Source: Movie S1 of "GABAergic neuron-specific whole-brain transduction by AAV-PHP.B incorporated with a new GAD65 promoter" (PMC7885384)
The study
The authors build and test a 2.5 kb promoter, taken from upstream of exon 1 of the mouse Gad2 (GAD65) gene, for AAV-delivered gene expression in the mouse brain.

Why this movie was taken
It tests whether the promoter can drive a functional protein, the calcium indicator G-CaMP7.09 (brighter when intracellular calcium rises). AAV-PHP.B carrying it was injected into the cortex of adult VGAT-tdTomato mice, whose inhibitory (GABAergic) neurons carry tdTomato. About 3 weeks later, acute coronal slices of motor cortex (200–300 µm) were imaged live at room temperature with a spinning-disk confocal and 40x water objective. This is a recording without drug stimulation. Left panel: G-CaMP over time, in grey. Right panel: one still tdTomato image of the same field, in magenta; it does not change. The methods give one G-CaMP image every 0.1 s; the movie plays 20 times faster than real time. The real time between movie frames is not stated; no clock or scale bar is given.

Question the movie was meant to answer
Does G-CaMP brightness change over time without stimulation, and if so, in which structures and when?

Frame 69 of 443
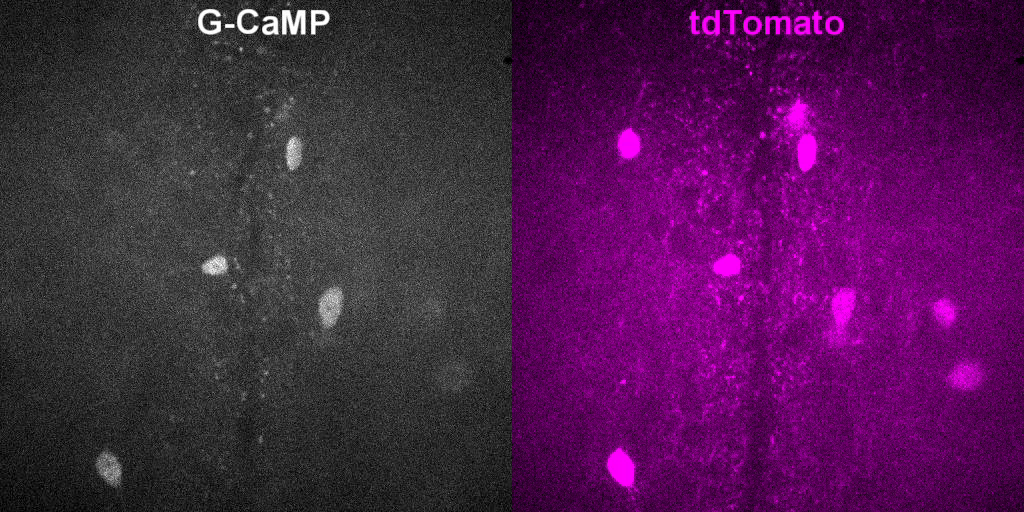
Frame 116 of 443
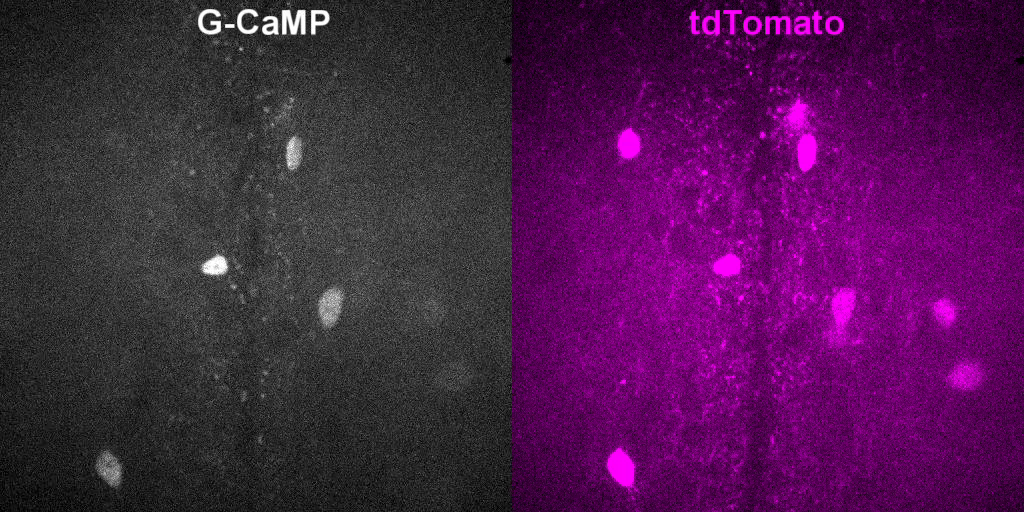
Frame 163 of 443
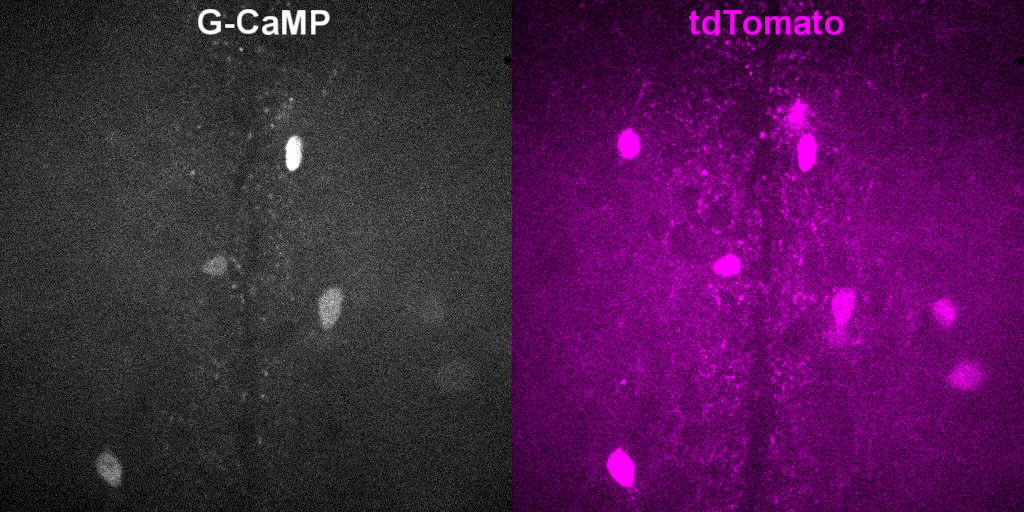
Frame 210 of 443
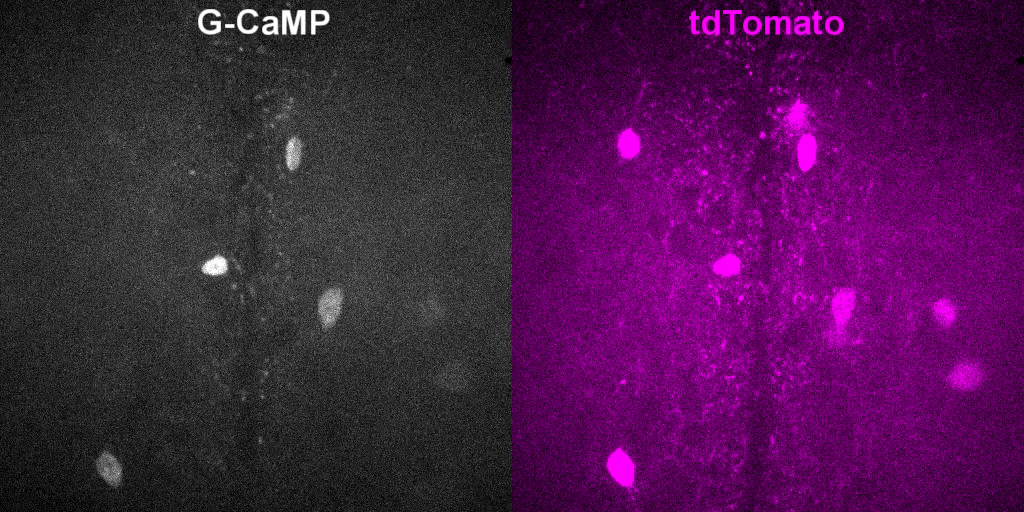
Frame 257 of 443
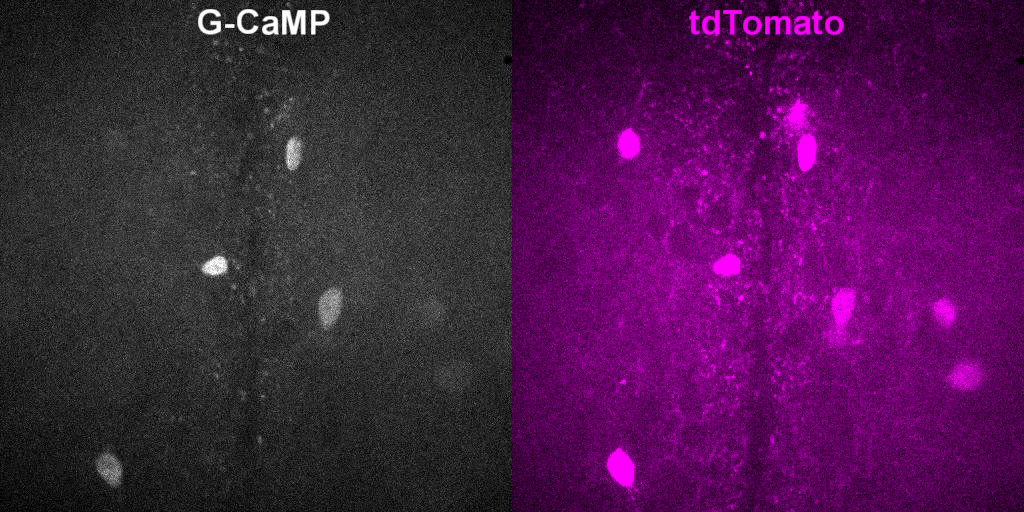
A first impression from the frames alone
Two-level calcium switching with very variable dwell times. The soma is dim at 79-90, bright at 101-143, dim at 163-186, bright at 197-336, dim at 351-357 and bright at 368-443. It settles near two repeatable levels and spends little time between them. The complete high phases last roughly 54 and 156 frames, and the later low phases roughly 35 and 18, so this is not a fixed-period oscillation. Inference: the cell may be bistable, moving between quiet and persistent firing, or may follow a switching synaptic drive. Repeated recovery argues against irreversible calcium overload. Display saturation could make the high level look flatter than it is.

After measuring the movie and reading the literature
One inhibitory neuron toggles between two calcium levels
In an unstimulated slice of mouse motor cortex, one of seven measured cells jumped abruptly to nearly the same high calcium level three times and held it for very different lengths of time, while a neighbour kept giving brief pulses; what causes the switching was not tested.

Whether this neuron is truly bistable cannot be tested on a movie: that needs a patch electrode and synaptic blockers. What can be tested is the pattern, and it holds in 1 of 7 measured somas.

Inhibitory neurons in a resting slice are expected to be quiet or give short calcium pulses. Cell A instead switches between a low and a high calcium level. Half-level crossings fall at frames 98, 150, 188, 344 and 362, so complete high phases last 52 and 156 frames and low phases 38 and 18. Up to 30% of soma pixels are clipped, but pixels that essentially never clip show the same two modes. After bleach correction the three high phases average 35.9, 36.0 and 36.2. At an assumed 30 frames per second the complete high phases last about 35 and 104 seconds.

All three onsets take under three frames between 20% and 80% and follow a flat baseline. Falls take 8-9 frames. None of six other somas steps at the five switches.

Several measurements cut against a clean switch. The high level sags 10% per 100 frames in the longest phase and the third low level is raised. A thin process above the soma follows it on held-out frames (r=0.40, shifted maximum 0.18), but in a graded way: strongest just after onset, and late in the long high phase no different from the low phase before it. No distant bouton follows the cell, although the method found two for cell B. One other soma is weakly correlated (r=0.38, p=0.06).

I infer long bouts of depolarisation or spiking. A private on/off input would look identical to intrinsic bistability, and a non-spiking plateau is not excluded. Fixed overload is unlikely because the cell recovers, unlike calcium-filled neurons in neonatal slices.

The source paper calls the movie another example of spontaneous activity. Figure 7 plots brief transients and drug responses, no plateau, and the supplementary PDF has no calcium data. The nearest result is barrage firing in slice interneurons, of similar length but induced by hundreds of evoked spikes (also). Firing-quiet bistability in PV cells is known on a sub-second scale. What is left is unstimulated, repeated entry to nearly one level in a single cell. I read only passages of these papers. This is a real single-cell lead of a known kind, worth a patch recording and no wider claim.

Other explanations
1. On/off synaptic or neuromodulatory drive to a monostable cell (~35%). For: inputs remain in slices; weak correlation with one other soma (p=0.06). Against, weakly: no step in 6 other somas at 5 switches; high-state fluctuations unrelated to B (r -0.19 to 0.10). A private input is not excluded.
2. Retroaxonal barrage firing, counted within intrinsic (~12%). For: long bouts in slice interneurons. Against: published bouts follow hundreds of evoked spikes, while A's 3 onsets have no visible ramp or pulses beforehand (subthreshold or single spikes could be missed). Published means are ~27-48 s, but minutes occur, so duration alone does not exclude it.
3. Non-spiking plateau, depolarisation block or store release (~15%). Not excluded; the missing boutons and graded process are compatible with it.
4. Slice injury with unstable excitability (~8%). Calcium-filled injured neurons in neonatal slices did not respond; A recovers twice from complete high phases, plus the decay at frame 69.
5. Clipping, focus, drift or splicing (<3%): rejected. Indicator saturation may still flatten the top; A's ratio of at least 4.2 is below the largest responses in Fig. 7f (~6 dF/F), but resting levels differ between cells.

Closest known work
NEAREST: PMC3952511 (opened at passages), persistent barrage firing in neurogliaform and some fast-spiking interneurons in piriform and neocortical slices; means 35.6 s and 9.8 s, sometimes minutes. Same: long self-sustained activity in slice interneurons. Differs: electrically induced by hundreds of spikes. Left as possibly new: repeated entry without stimulation, from a quiet calcium baseline, to nearly one level, in 1 cell.
PMC6194108 (passages): induced barrage firing in hippocampal NPY cells, mean 33 s, up to >1 min, astrocyte-dependent.
PMC12650491 (passages): persistent firing in neurogliaform cells on a T-type-dependent afterdepolarisation; induced.
PMC11069434 (passages): ectopic firing in neocortical PV and SOM cells for seconds after stimulation.
PMC11236577 (passages): firing/quiet bistability in PV interneurons, hundreds of ms.
PMC11232372 (passages): calcium-overloaded neurons in neonatal slices.
PMC9221547, PMC13393760 (passages): interneuron GCaMP imaging; no two-level plateaus in the passages returned.
PMC4584246 (abstract only): spontaneous state switching in zebrafish Purkinje neurons.
Only passages were read, so absence from these papers is not proven.

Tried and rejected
Clipping as source of two levels: rejected. Bleaching, focus, drift, repeated frames: rejected. Shared steps in 6 other somas: none in 30 tests; the largest, z=-2.5, is cell B, whose own brief pulses produce such values. Precursor ramp: none in 3 onsets. Triggering by B: A's switches fall at B phases 0.14, 0.00, 0.46 (up) and 0.67, 0.75 (down), no lock but n=5. Effect of A's state on B: all 6 short B intervals (<10 frames) of 23 fall while A is high, 0 of 5 while low; p=0.29, inconclusive. Ripple in the high state: no dominant period. Distant boutons of A: none found, though the method found two for B. Withdrawn from my first draft: the lower-left soma patch as 'not pursued' (now r=0.38, p=0.06) and the claim that the process follows 'the same time course' (it is graded).

